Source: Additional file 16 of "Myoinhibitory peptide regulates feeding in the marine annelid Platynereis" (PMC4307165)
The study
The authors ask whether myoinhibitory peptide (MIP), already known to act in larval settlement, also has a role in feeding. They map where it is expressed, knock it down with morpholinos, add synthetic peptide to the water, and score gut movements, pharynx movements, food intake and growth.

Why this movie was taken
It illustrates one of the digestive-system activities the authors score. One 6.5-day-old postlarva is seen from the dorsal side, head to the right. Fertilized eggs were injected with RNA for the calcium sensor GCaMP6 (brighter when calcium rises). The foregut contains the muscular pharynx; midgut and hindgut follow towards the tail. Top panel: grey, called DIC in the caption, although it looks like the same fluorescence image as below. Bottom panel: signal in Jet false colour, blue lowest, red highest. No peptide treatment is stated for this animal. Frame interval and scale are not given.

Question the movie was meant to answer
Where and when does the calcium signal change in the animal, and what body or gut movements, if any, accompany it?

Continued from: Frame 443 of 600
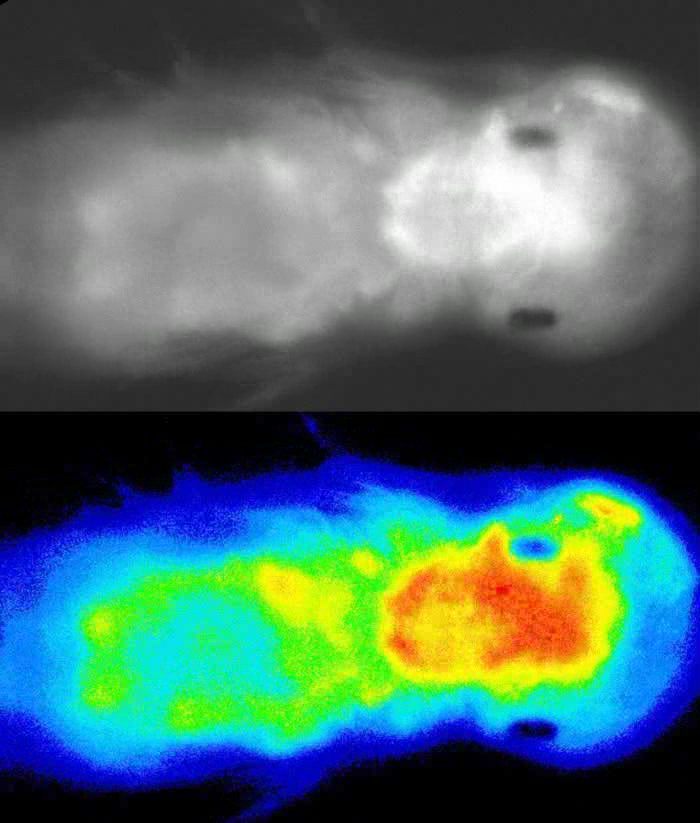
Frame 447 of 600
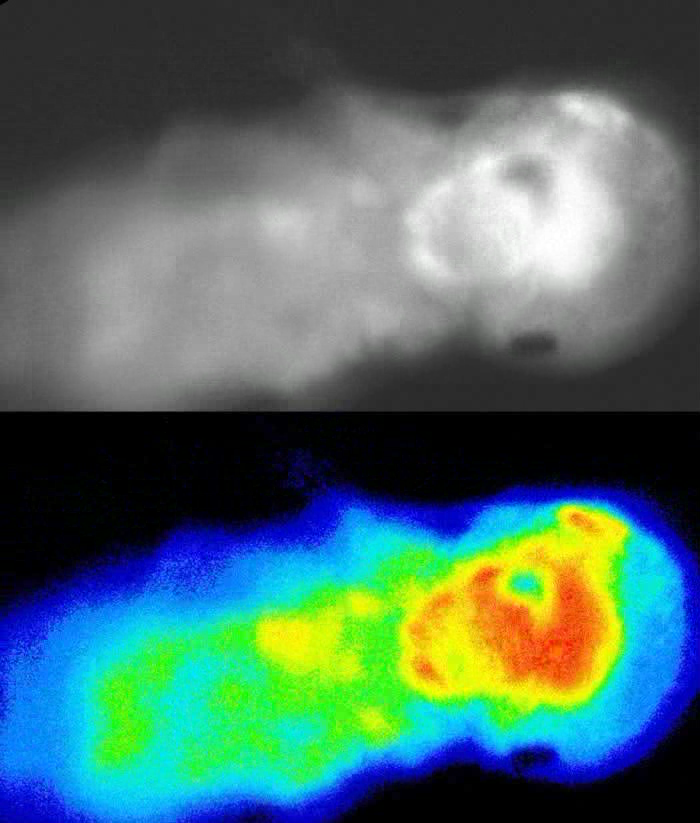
The body wall now twists strongly, the third such twist to follow a pharyngeal calcium rise. The trunk swings toward the animal's right within these four frames, fastest after 444, while the head rolls, carrying the left eye over the pharynx and the right eye closer to its margin. Longitudinal or oblique muscles have probably contracted unevenly. Their own calcium rise is not resolved, perhaps because they are thin or out of focus.

The pharynx again slides forward: its rear moves toward the eyes while its visible front barely advances, so it looks shorter and rounder. As in the earlier twists this is probably protraction beneath the head, with the tip out of view. GCaMP6 signal was already high and changes mainly in distribution, so the twist needs no new pharyngeal calcium rise. A bright rear rim now stands apart from the front mass across a dimmer zone, recalling the first bout. That zone may be lumen or less active muscle, but tilt could also expose it.

The midgut's rear patches blur and dim as the trunk swings, more likely from tilt than falling calcium; no wave travels along it.

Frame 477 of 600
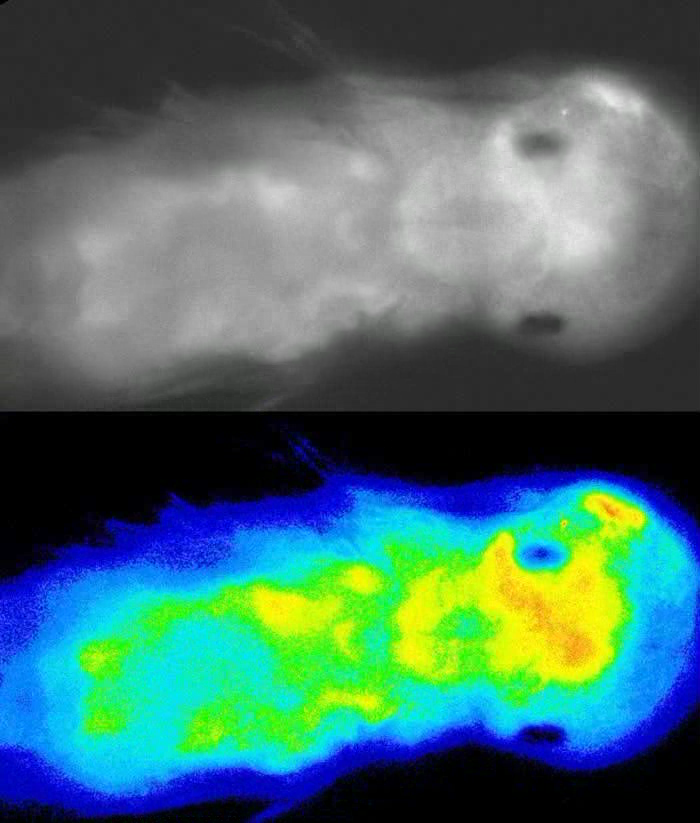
The body wall deepens its twist until about frame 453, holds most of it to about 460, then releases it as the pharynx begins to relax. Near frame 455 the pharynx's rear is at its closest to the eyes, having moved by nearly half the eye spacing since the bout began, the strongest forward slide so far. At 457 GCaMP6 signal is strong around the wall, with bead-like spots inside, which are probably muscle bundles exposed by the tilt. The rear then moves back from the right eye, mostly by about 468, while the head rolls back and signal starts to fall. Pharyngeal and body-wall drive may therefore be ending together, although unrolling also reduces overlap and brightness.

The signal keeps dropping after 468, when the rear barely moves, so calcium is probably being cleared. The front and the strip behind the left eye again stay brightest. An oval dim centre becomes clearer against the wall, as after the third bout, but the whole organ is fading, so this does not show the lumen opening.

The trunk swings back toward the animal's left by 477 and both eyes clear. The midgut's patches sharpen as it levels, without a travelling wave.

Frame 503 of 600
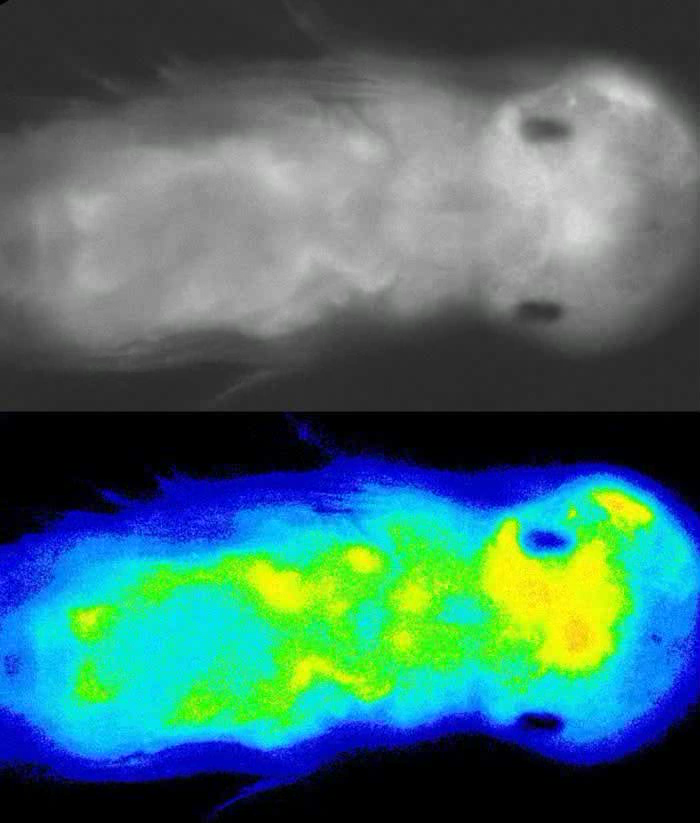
The pharynx keeps recovering from its fourth bout, now almost entirely through falling calcium rather than movement. GCaMP6 signal declines gradually around the rear wall until only a few weak spots remain, probably muscle bundles that recover last. Its rear barely shifts relative to the right eye, so lengthening had largely finished earlier, while calcium clearance continues. The front also weakens, but the area behind the left eye and the midline between the eyes stay brightest, as after previous bouts; brain probably contributes to the midline signal. The oval centre dims with the wall and hardly changes shape, so it shows no new lumen movement.

The trunk swings slowly and smoothly toward the animal's left, straightening in line with the head, which suggests body-wall relaxation. The eyes keep nearly the same spacing, so head roll explains little of the pharyngeal dimming. The head-edge patch fades slightly too, perhaps because its own calcium falls. The midgut patches keep their brightness, arguing against general bleaching, and no wave travels along them.

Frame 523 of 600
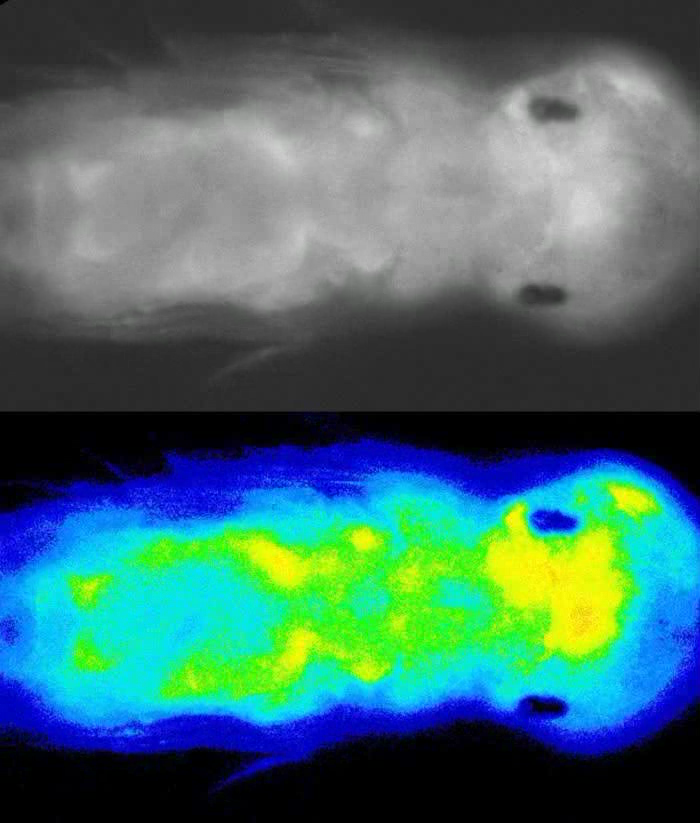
The pharynx is almost back at rest after its fourth bout, and it does not fire again here. GCaMP6 signal in the last weak spots along its rear wall fades a little further, so the remaining muscle bundles are probably still clearing calcium. The organ hardly lengthens, and its dim centre keeps its shape while losing contrast with the wall. Signal between the eyes and behind the left eye persists, as in earlier rests, which again fits a standing brain contribution. The head-edge patch continues to fade slowly.

The body wall is also quiet. Trunk and head turn by a similar small angle, with the rear moving farthest toward the animal's left, so the animal mostly pivots as one piece rather than bending. The muscles have probably reached resting tone, and the slow pivot may be passive.

The midgut's front right patch changes shape slightly and its rear patches dim a little, more likely from tilt or local wall settling than from a calcium wave; none travels along it.

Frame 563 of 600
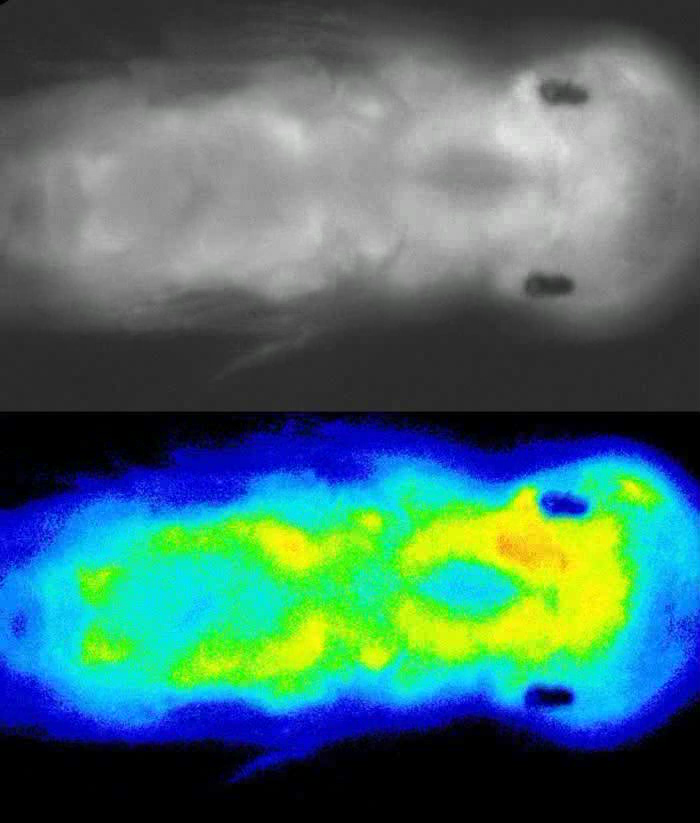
The pharynx fires a fifth time, after resting until about frame 560 with only faint signal along its walls. By 563, GCaMP6 signal has jumped around the whole wall, strongest again in the left front. The right and left sides rise together, so muscle groups on both sides probably share an excitatory drive. The four gaps between bout onsets are uneven, which argues against a strictly regular pacemaker.

A broad oval opens at the same moment, and its centre becomes dimmer than the tissue seen there at rest, as in the second bout. Brighter walls alone could not cause that, so the lumen has probably widened as wall muscle contracted. No food or water entry is visible.

The body wall does not twist: both eyes stay clear, and the animal only drifts slightly. The midline signal between the eyes and the head-edge patch show no matching jump. The midgut's front right patch enlarges a little, perhaps through tilt, but no wave travels along it.

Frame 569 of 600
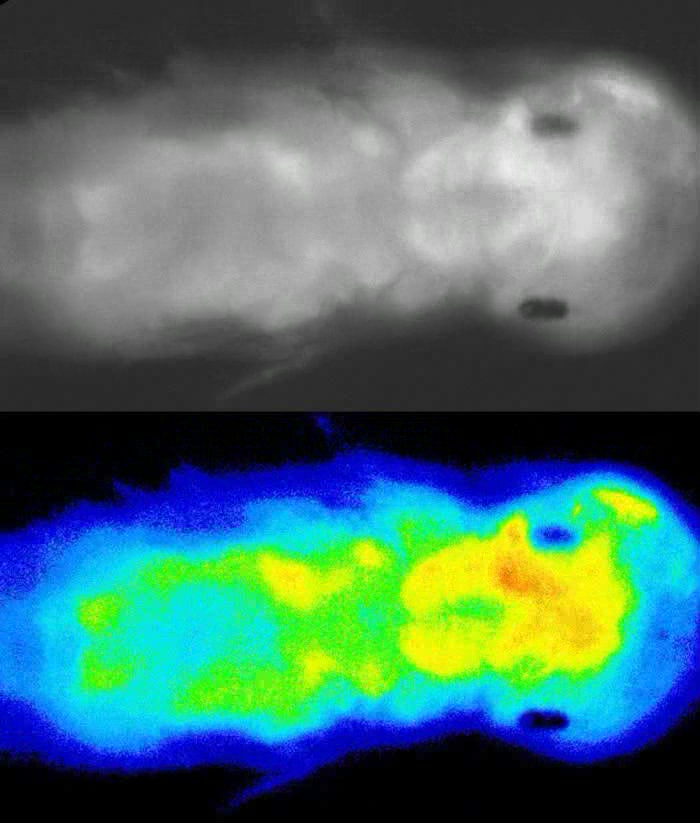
The pharynx now closes its lumen while its muscle is still strongly excited, as in the second bout. The oval stays open through frame 566, when fine bands cross the brightening wall, fitting radial muscle bundles. It then shrinks to a faint slit within three frames as the two sides thicken inward. GCaMP6 signal stays high or rises slightly, so this closure is not simply relaxation either. A second muscle group, such as circular fibres, may take over from the radial ones in an open-then-close stroke, although tilt could hide part of the lumen. The rear edge rounds up and moves toward the eyes by less than a tenth of the eye spacing, far less than in the twisting bouts.

The body wall begins to join in after pharyngeal calcium has risen, as in three earlier bouts: the animal shifts toward its right, and the left eye blurs as the eyes draw slightly closer, indicating a mild head roll. The head-edge patch brightens with it, again suggesting orientation dependence. The midgut's front right patch shrinks, probably through tilt, without a travelling wave.

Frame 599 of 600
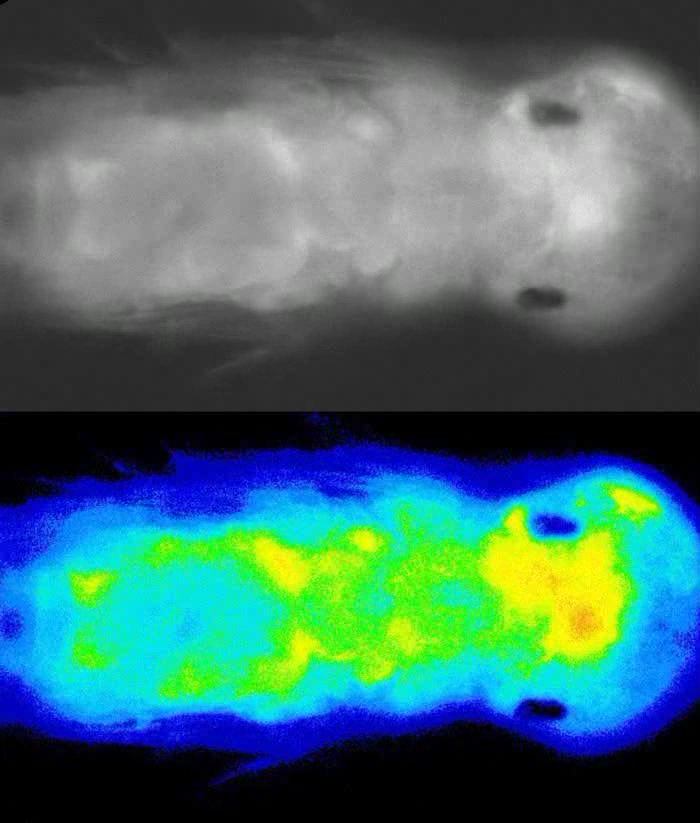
The pharynx ends its fifth bout by relaxing from rear to front, with no full body twist. GCaMP6 signal along the rear walls falls mostly between frames 574 and 584, then fades more slowly, so motor drive to the rear muscles has probably ended and calcium is being cleared. The signal between the eyes instead strengthens until about frame 580 before weakening, while posture hardly changes. Late-active front muscle could explain this, as could brain, and it recalls the rise at this place just before the fourth bout.

The pharynx's rear slips slightly tailward, consistent with lengthening or retraction. The slit-like lumen gives way to a faint oval as calcium falls, but the walls are fading too, so this does not show it reopening.

The mild roll I noted last time holds until about 579 and then slowly reverses, and the animal drifts toward its left. It never grew into the large twist of the first, third and fourth bouts, so pharyngeal activity does not always recruit one. The midgut's right band shrinks and its left rear patch brightens slightly, probably through tilt. No travelling wave appears.

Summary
The pharynx works as a separately driven muscular organ in the foregut: calcium rises in its wall, probably triggered by motor neurons, and the organ changes shape. It fired five bouts at uneven intervals, starting at about frames 26–30, 233–236, 374–378, 428–432 and 561–563. Calcium rose within a few frames each time, on both sides together, and fell much more slowly, generally from the rear forward. A dim centre, probably the lumen, appeared at each onset. In bouts two and five it became dimmer than at rest, so the lumen probably opened, then narrowed while calcium was still high (238–246, 566–569). These two bouts were weak. In the three strong ones (one, three, four) the body wall twisted, the head rolled and the pharynx's rear slid toward the eyes by a third to nearly half of the eye spacing (65–80, 378–390, 438–455), all later reversing. Another movie of this study labels such a slide “extension of pharynx”, so this is probably protraction; the tip is hidden and no ingestion was seen. Signal between the eyes, probably partly brain, also rose, once before a bout (413–425). The midgut was carried along without a travelling wave.

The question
Calcium changes most clearly in the pharynx, in five bouts: weak ones come with lumen opening and closing, strong ones with a forward slide and body twisting. The movie answers this clearly for the timing and place of pharyngeal activity, but only partly for movement, because head roll and focus alter both shape and brightness. In two quiet stretches (295–366, 495–555) no change travelled along the midgut, where a wave of about 4% would have stood out; weaker or masked activity, and activity during movement, stay open, as does calcium in hindgut and body wall. Without a time scale, rates remain unknown. One animal without stated peptide treatment says nothing directly about MIP's role.

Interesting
1. The large twist and forward slide follow pharyngeal calcium in the three strong bouts, while the weak bouts bring only a mild roll or none. A shared command recruited above some drive, or sensory feedback from the pharynx, could explain this, as could coincidence. The order is fairly certain, the cause is not, and overlap and tilt inflate some peak brightness. Image more animals, from the side as well, then ablate or silence pharyngeal neurons and score slides and twists.

2. The lumen seems to open and then close while calcium stays high in bouts two and five. Radial and circular muscles may act in sequence, as in a suction stroke. Confidence is moderate, since only one focal plane is seen. Combine muscle-specific GCaMP with fast volumetric imaging and suspended beads to detect intake.

3. Signal between the eyes rises by itself before the fourth bout (413–425), with the head level and the pharynx still dimming, and again late in the fifth. Brain cells preparing a motor command or front foregut muscle could cause it. Confidence is low, with one clear case before a bout. Test with neuron-specific GCaMP, a calcium-insensitive reference fluorophore and many bouts.

